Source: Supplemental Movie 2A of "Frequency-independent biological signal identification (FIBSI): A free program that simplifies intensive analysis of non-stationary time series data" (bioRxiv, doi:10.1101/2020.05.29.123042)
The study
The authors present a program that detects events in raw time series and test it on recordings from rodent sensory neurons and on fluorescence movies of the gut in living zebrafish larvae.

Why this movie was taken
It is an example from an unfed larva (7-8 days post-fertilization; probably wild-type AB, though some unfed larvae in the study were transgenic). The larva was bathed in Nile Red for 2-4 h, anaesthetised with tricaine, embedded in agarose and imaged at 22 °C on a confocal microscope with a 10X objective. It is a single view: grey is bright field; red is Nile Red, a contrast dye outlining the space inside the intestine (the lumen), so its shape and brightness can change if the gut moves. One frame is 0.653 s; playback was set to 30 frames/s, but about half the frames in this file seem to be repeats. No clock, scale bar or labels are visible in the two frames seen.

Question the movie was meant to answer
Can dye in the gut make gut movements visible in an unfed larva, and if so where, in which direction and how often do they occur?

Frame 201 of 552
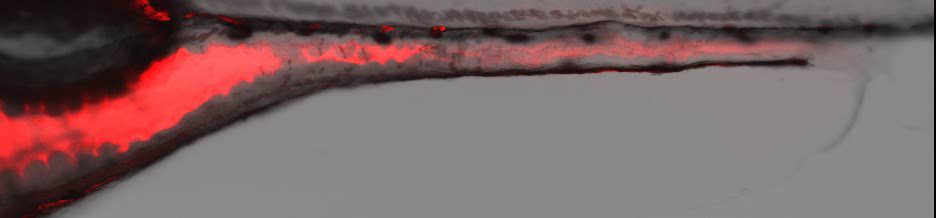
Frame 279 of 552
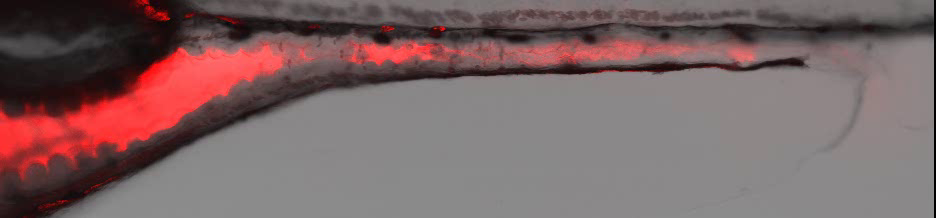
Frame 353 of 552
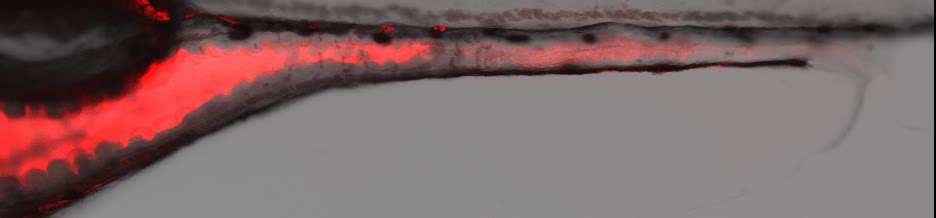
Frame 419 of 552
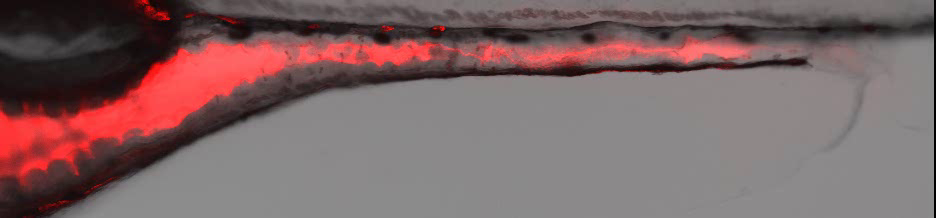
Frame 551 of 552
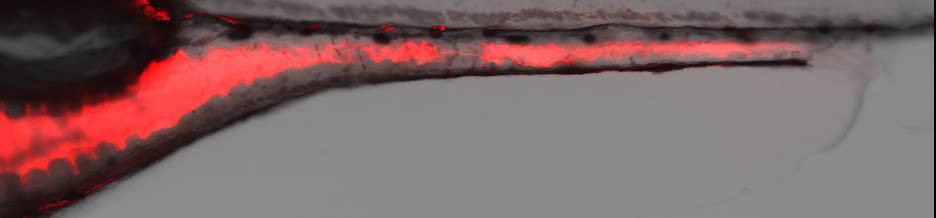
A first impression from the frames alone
Two expulsions with different mechanics: bolus burst and slow leak. Seen: at frame 268 a rounded bolus distends the terminal hindgut and bows the lower wall, and a plume lies outside by frame 279 with a smaller bolus left behind. The second release (about 416-441) shows no rounded bolus or bowed wall: an elongated column lies in the hindgut at 419, reaches toward the outlet at 425, and haze is outside at 441. It follows the larger load. Inference: load size alone does not set how dye leaves. Outlet tone, or how tightly the wall closes in front of the bolus, may decide between burst and leak.

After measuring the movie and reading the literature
Larval fish gut empties fast or in steps
In one anaesthetised zebrafish larva, two releases put similar amounts of visible dye into the water, one as a single burst in about 3 s and one in two steps over about 14 s, while a third, at least equally full column entered the outlet and slid back; why they differ was not tested.

What could not be tested comes first: outlet width, muscle activity and pressure are not visible here, so the cause of the difference is inferred. The counts are small: one larva, five approaches of dye to the outlet, with one large burst, one large two-step release, one return and two small releases.

In the burst, dye gathers in a round bolus before the outlet and the ventral wall bows by 8.5 px, about 12 um. The bolus then collapses and a plume appears outside; its 10-90% rise lasts 4 frames, 2.6 s. A smaller bolus remains.

In the other large release, dye forms a long column and the wall bows only 3.0 px. A puff emerges at 415-422, dye sits in the outlet canal, and the main plume follows at 434-442. The 10-90% rise lasts 22 frames, 14.4 s. This is a stepwise release rather than a slow leak. The two put similar dye into the water (82.9 and 86.7 kAU), and the order of speeds holds in four of four outside regions. Terminal load was similar, while dye farther upstream was 20% greater before the second.

A third approach, missing from the reader's note, narrows the explanations. At 484-496 a column with about 10% more terminal dye enters the canal and slides back by 502, with no rise outside. Load alone is therefore a poor explanation.

Some measurements go against outlet closure as the difference. Dye in the last segment falls almost equally low before both large releases, wall-tip position hardly moves, and dye height reverses at high thresholds. Upstream squeezing, or a hidden focal plane, remains possible. I put intermittent outlet opening at about 0.5.

Among four other movies, only 2E gives tentative support, with one double, one triple and one single rise outside its outlet; these pulses were not checked frame by frame. Movies 2B-2D show no clear plume.

The paper reports cloaca oscillations of 5-10 s and suggests that they may time defecation, but in Figs 3 and 4, Supplemental Fig 3 and the text read, it does not report or plot these releases. Okamoto and Hatta, the nearest paper opened, already describe bolus expulsion with calcium waves and rapid, nerve-arrested anus movements in larval zebrafish. What remains new is the contrast of outcomes in one larva. The next test is to image outlet muscle during many releases in larvae without anaesthetic.

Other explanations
1. Upstream drive differs (place, strength or timing of the contraction behind the dye, or fluidity), outlet passive (~0.3). For: tip dye falls alike before both releases; the event 2 column extends farther upstream and its widest point is at x~689 rather than ~731. Against: event 3 enters the canal and reverses with the largest terminal load.
2. Focal-plane or viewing effect (~0.13). For: one confocal plane, plumes may leave sideways, dye height depends on threshold. Against: bright-field bowing differs almost threefold; 4 of 4 outside regions agree.
3. Load alone (~0.06). Against: similar terminal loads gave three outcomes. For: upstream load was 20% higher in events 2 and 3 than in event 1, so only terminal load is matched between 1 and 2.
4. Compression or display artefact (<0.01).

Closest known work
PMC8821699 (Okamoto and Hatta 2022; passages opened) is nearest: in larval zebrafish, calcium waves accompany propulsion and expulsion of a bolus; blocking the anus with agarose gives repeated strong events; rapid anus movements of 7.7 cycles/min are arrested when two nearby neurons are activated. Same: bolus expulsion and a nerve-influenced anus. Left as new: single-burst and two-step releases of similar size, and a return from the canal, in one larva.
PMC10245550 (passages opened): in chick embryos hindgut waves trigger cloacal contractions. Same: wave-outlet coupling. Differs: species, no release modes.
Abstract only: PMC8450359 (human rectoanal reflexes), PMC4244571 (fly larva hindgut and sphincter), PMC6155399 (immersion dye filling the larval fish gut and excreted).

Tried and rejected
"Slow leak" rejected: two steps joined by a slow rise. "No bowed wall" corrected to 3.0 px. "Larger load" holds only in the longer window. My earlier use of the emptied tip as support for closure specific to the burst is withdrawn: it also empties before event 2. Wall-tip position was too weak (about 1 px). Terminal dye height depends on threshold and reverses at high thresholds, so bright-field bowing was used. Three scripts stopped partway on an argument or memory error; the needed parts were rerun.

